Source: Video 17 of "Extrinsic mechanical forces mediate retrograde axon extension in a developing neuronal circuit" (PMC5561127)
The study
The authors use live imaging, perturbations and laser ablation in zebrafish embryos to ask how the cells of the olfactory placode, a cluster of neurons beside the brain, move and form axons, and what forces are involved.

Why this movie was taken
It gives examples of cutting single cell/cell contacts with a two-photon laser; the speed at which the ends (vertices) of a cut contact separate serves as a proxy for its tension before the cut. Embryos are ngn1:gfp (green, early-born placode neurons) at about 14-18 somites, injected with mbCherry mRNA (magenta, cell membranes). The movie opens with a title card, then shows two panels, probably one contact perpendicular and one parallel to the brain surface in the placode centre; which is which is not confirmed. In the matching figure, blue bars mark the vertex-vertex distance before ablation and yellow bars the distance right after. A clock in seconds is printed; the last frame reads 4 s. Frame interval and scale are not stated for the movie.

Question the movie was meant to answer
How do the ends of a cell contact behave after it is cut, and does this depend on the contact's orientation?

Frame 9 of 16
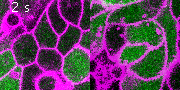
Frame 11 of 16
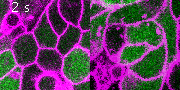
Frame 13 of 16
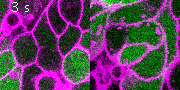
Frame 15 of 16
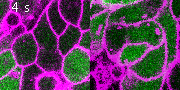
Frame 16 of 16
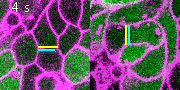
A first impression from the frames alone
Cutting one contact appears to join the cytoplasm of two placode cells within one image interval. Seen: between frames 12 and 13 mbCherry is lost along the contact, the GFP-poor cell brightens and its bright partner dims. The shift continues to frame 15, where a slope replaces the sharp step. Known: bleaching can dim a cell but cannot raise GFP in its neighbour. Inference: the pulse opened both membranes and GFP passed from one cell to the other. A cut meant to test contact tension may then also merge two cells, so turgor, ions and calcium could change and affect the recoil. The background does not mention this, and the same exchange would be invisible between cells of equal GFP level.

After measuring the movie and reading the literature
Laser cut probably let two cells share contents
At the one laser-cut cell contact in this zebrafish movie where it could be tested, green protein appeared in the dim cell and faded from its bright neighbour, so the cut meant to test tension probably also opened a passage between the two cells.

No test that could prove transfer exists in these data: there is no marked cytosolic protein, dye, z-stack or long follow-up. What follows rests on one cut contact of two.

The cut is meant to release the tension along one cell boundary. In the right panel the boundary separates a dim cell from a bright, GFP-rich one. For ten images the dim cell stays at 0.285-0.31 of the level of uncut neighbours. In the first image without the mbCherry boundary it is 0.46, then 0.495 and 0.53; the partner falls from 1.41 to 1.21, 1.16 and 1.13. Both go on changing after the pulse, with block-bootstrap intervals that exclude zero. The largest changes in the panel lie in this pair, and the image does not shift. That is seen.

The inferred cause is an opening through both membranes. Bleaching cannot raise raw green by 76%, although uncut cells do recover about 8%. Loss exceeds gain, so bleaching or leakage also acts. A focus change is less likely, because the change is reciprocal and continues, but one plane cannot exclude it. The flat profile of the dim cell means either fast mixing inside it or a longer pause than the clock shows. Indeed the printed clock, about 0.33 s per image, disagrees with the authors' statement that three images take 3-4 s.

The left contact does not confirm the effect. Both its cells dim, and neither shows a clear trend after the cut. Its levels are closer, so it is a weak test, but it counts as no clear transfer. It does argue against green light made by the laser itself.

Supplementary Movie 14 destroys whole cells. In one of two examples a dark pocket beside a bright area fills with green, but nuclei there fade too. It is an analogy, not a repeat.

Fig. 8f shows the same right-hand cut at +3 s, greener and without comment. The Methods aim to avoid cavitation and measure only vertex distances. The reply to reviewers says later frames were cropped away; they could show whether the opening reseals.

The mechanism is known: laser pulses on a contact fuse mouse blastomeres, and laser wounds let fly epidermal cells share GFP. New is only the apparent exchange at one contact cut for tension. Frequency, fusion, and any effect on recoil or on the comparison of orientations are untested.

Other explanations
1. Focus shift or a bright cell entering the plane, about 0.08. For: the Methods admit focus changes at cut interfaces; correlation outside the pair falls slightly. Against: outlines stay, drift is 0.1 px or less, the change is reciprocal and continues. No z-stack can exclude it.
2. Laser-induced green light in the dim cell (autofluorescence or photoconversion), about 0.04. Against: no green rise in the left pair, and it would not explain the partner's continuing loss. Caveat: the pulse number, 5-10, may differ between the cuts, and left-pair bleaching could hide a small rise.
3. Bleaching plus reversible recovery as the whole cause, about 0.02. It acts in part: uncut cells recover about 8% and the left pair dims. It cannot raise raw green in the dim cell by 76%.
4. Gap junctions or display scaling or noise, about 0.01 together. GFP is too large for gap junctions (established knowledge); uncut cells in the same panel are nearly stable.

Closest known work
PMC8534476 (opened), nearest for mechanism: laser pulses on the contact of two mouse blastomeres fuse them; a bubble making a pore in both membranes is described as a prerequisite. Differs: intended fusion, 20-60 min, early mouse embryo; here cavitation was meant to be avoided.
PMC13597085 (opened), nearest for readout: cytoplasmic GFP passes into neighbours by 2 min after a laser wound in fly epidermis, before border loss. Differs: cells around a wound, minutes, not a cut contact.
PMC3218030 (opened): femtosecond pulses make holes in single cells of live embryos, including zebrafish, and let molecules in. Differs: uptake from outside.
PMC2270268 (not opened; search opening only): laser delivery of a dye into zebrafish embryonic cells.
What is left as new: apparent GFP exchange across one contact severed as a tension test. Ten searches returned no such report; papers outside the open collection could not be searched.

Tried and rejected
- Left contact as a replicate: no rise in the lower cell; the share shift could be asymmetric bleaching.
- A watershed mask of the left lower cell leaked into brighter cells; replaced by hand-placed regions.
- Movie 14 as confirmation: right example, pocket 36 to 85, adjacent bright area 125 to 70, uncut bright cell at 171-180 until the last frames, when it falls to 151. Blocks rising over 25%: right, 20 of 314 (19 of 174 within 8 px of the drawn region, 0 of 30 beyond 25 px); left, 11 of 299, against 95 falling. Nuclei in the pocket fade and nuclear-image correlation drops to about 0.82 (0.99 in a far region), so cells were damaged and cell debris or movement could contribute. In the left example a rim cell falls 77 to 22 and returns to about 92, and the low dark band in the right example rises only about 86 to 94.
- Fig. 8f as independent support: withdrawn, same cut.
- A folder named other8 was present that I had not opened; it was listed but no frames were used.

